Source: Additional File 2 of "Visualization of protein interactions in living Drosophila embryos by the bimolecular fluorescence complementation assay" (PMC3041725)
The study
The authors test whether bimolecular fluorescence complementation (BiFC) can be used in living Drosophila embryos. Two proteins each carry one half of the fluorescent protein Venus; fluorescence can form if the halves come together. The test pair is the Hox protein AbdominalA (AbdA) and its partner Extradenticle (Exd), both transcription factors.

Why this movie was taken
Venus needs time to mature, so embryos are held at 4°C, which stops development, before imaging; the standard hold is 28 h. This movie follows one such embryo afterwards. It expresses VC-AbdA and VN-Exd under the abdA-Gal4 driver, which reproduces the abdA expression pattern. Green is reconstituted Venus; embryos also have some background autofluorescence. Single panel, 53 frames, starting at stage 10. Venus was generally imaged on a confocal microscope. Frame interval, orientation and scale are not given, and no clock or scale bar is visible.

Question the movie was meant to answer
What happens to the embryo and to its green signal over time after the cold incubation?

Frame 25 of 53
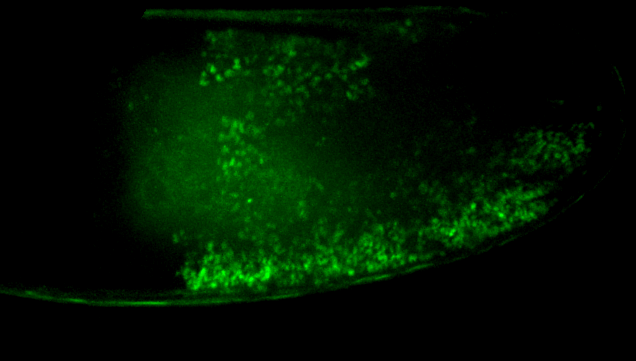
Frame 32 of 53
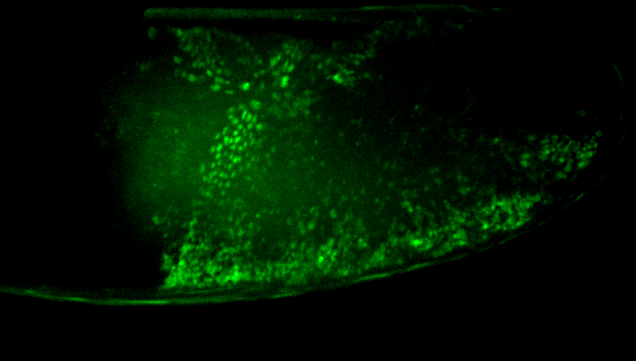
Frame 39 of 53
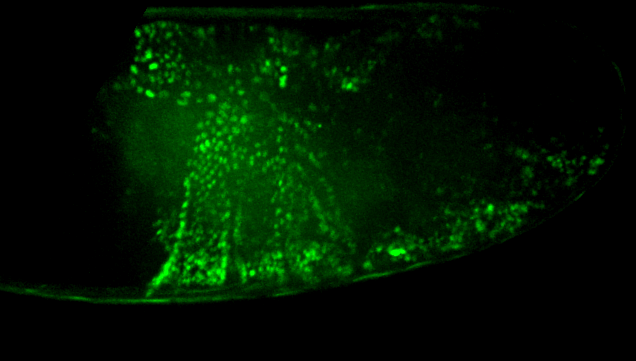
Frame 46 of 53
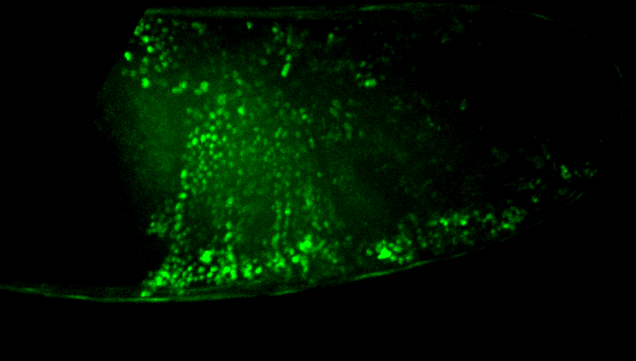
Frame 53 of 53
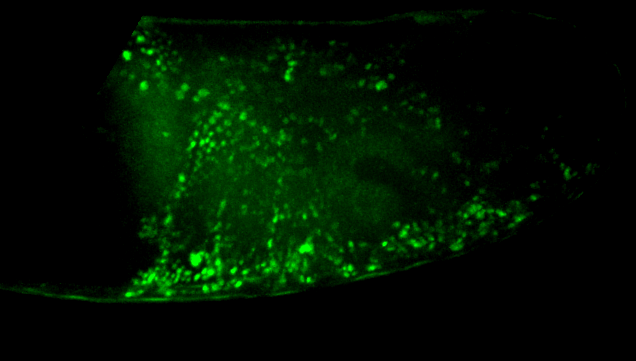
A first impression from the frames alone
Outsized bright bodies at regular places. Frames show: bodies larger and brighter than surrounding nuclei appear between about frames 35 and 41. Two hold their places next to files to frame 53, and a more posterior one breaks into a broader group around frame 47. Their spacing looks segment-like. Established knowledge: AbdA is needed for oenocyte formation, and oenocytes form clusters in abdominal segments. Phagocytes can also accumulate stable fluorescent protein from dying cells. Inference: oenocyte clusters, neural or sense-organ clusters, or macrophages filled with Venus are all possible. The ventral position is not ideal for oenocytes. Oenocytes would mean that the complex concentrates in a tissue depending on AbdA, while macrophages would mean that the brightest signal no longer reports interaction where it formed.

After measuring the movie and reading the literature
Three oversized bright clumps along the embryo's belly
Late in this movie of one fly embryo, three clumps two to three times as wide as ordinary nuclear spots light up near the belly and move with the tissue around them; they are most simply small groups of strongly expressing cells, but their identity was not tested and scavenger cells or overlapping nuclei are not excluded.

What could not be tested comes first. There is one embryo and no second movie, no cell marker, no depth stack and no frame interval. Segmental spacing was tested and not supported: the three bodies lie about two file spacings apart, and their phases agree no better than chance (p=0.20, n=3).

What is seen is modest but real. As the trunk takes segmental form, three of three listed bodies near the ventral edge become wider (11-13 px against a median of 4-5 px) and brighter in total than nearly all ventral spots. Overall brightness does not rise with them. They do not arise together: C is a small spot at frame 31, dims at 36 as local tissue shifts, and swells from 37 to 41; A consolidates at 40-41 and B by about 46.

All three ride with the tissue: 31 of 35 steps agree with the surrounding patch within 2.3 px, and the four misses fall where the match is poor. C comes apart at frames 46-47, when the embryo jerks, which fits a group pulled apart or tilted out of focus. C is lobed beforehand, and A begins as separate spots.

One measurement weakens their distinctness. The area test finds A in 11 of 14 frames, B in 8 of 14 and C in 8 of 10, but also eight other components, all in crowded nuclei at the ventral ends of files. Clipping can therefore merge ordinary nuclei into objects of this size.

The best reading, about 48%, is small stationary groups of strongly expressing cells. Fig 7b, another embryo with the same proteins and driver at stage 15, shows by eye at least three ventrolateral clumps in BiFC, matched in the anti-HA panel for VN-Exd. If these are the same structures, which is inferred, abundant fusion protein suffices and no special complex formation is needed. Their closer spacing and more lateral place count against equivalence. The paper does not comment on them. Figures 2 and 3 show nothing comparable.

Overlap of ordinary nuclei is next, about 25%. Macrophages follow, about 20%: place and stage suit them, but stage-15 macrophages wander and load did not slow them, whereas these bodies stay put. Oenocytes arise dorsally and are unlikely.

Cell type and cause remain untested. What is new beyond Fig 7b is only the time course in one embryo. An unsaturated z-stack with a macrophage marker would decide.

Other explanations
1) Overlap of ordinary nuclei or a focus change, about 25% (raised). For: 8 other components, all in crowded nuclei, pass the same area test; display is clipped; C dims at f36 and breaks up with tissue shifts. Against: A and B are found repeatedly (11 and 8 of 14 frames) at top flux rank, and are wider than spots.
2) Macrophages filled with Venus from dead cells, about 20%. For: large, irregular, growing brighter; macrophages line both sides of the nerve cord, corpse load peaks at stage 15 and some carry seven or more. Against: 3 of 3 bodies stay with the tissue, whereas stage-15 macrophages wander and load did not alter basal motility. Weak point: frame interval unknown, and no moving macrophage was available in this movie as a positive control.
3) Oenocyte clusters, about 3%. For: three to nine cells in A1-A7, dependent on AbdA/Exd/Hth. Against: dorsal ectoderm origin; the bodies are ventral.
4) Aggregate or autofluorescent debris, about 4%. For: compact and bright. Against: lobed, multi-spot form in C and A.

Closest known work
Nearest: PMC3041725 (source, opened): same proteins and driver; Fig 7b has similar, unremarked clumps. Differs: fixed, HA-stained, another embryo. What is left as new is only the time course in one embryo (appearance at f31-46, riding with tissue, C's break-up).
PMC7612538 (opened at passages): macrophages with uneven corpse loads, peaking at stage 15; an apoptosis reporter, not BiFC. PMC7428013 (opened at passages): macrophages line the nerve cord and clear dying cells; no BiFC. PMC5536354 (opened at passages): AbdA/Exd/Hth in oenocytes, clusters of 3-9 cells in A1-A7; dorsal. PMC3383740 (opened by keyword; no matching report). PMC3383734 (opened; describes a picture of a living stage-14 AbdA/Exd embryo that I could not view). PMC5667929 (listing only, not opened): AbdA, Exd and Grh in larval neuroblast death; different stage. No paper found describes these bodies; the search was limited to titles and abstracts.

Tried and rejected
Global brightening: rejected. Whole-frame drift: rejected by comparing each body with its surrounding patch. Segmental register: not significant, n=3, p=0.20. Area as a unique mark of the bodies: failed, 8 other components in crowded nuclei also pass. Intrinsic disassembly of C: not supported, break-up coincides with the jerk at f46-47. Resolving A and B into nuclei: failed, cores clipped. Oenocytes: disfavoured by position. Dorsal bright spots as the same class: narrower, FWHM 7-8 px, one spot area sampled at two frames.

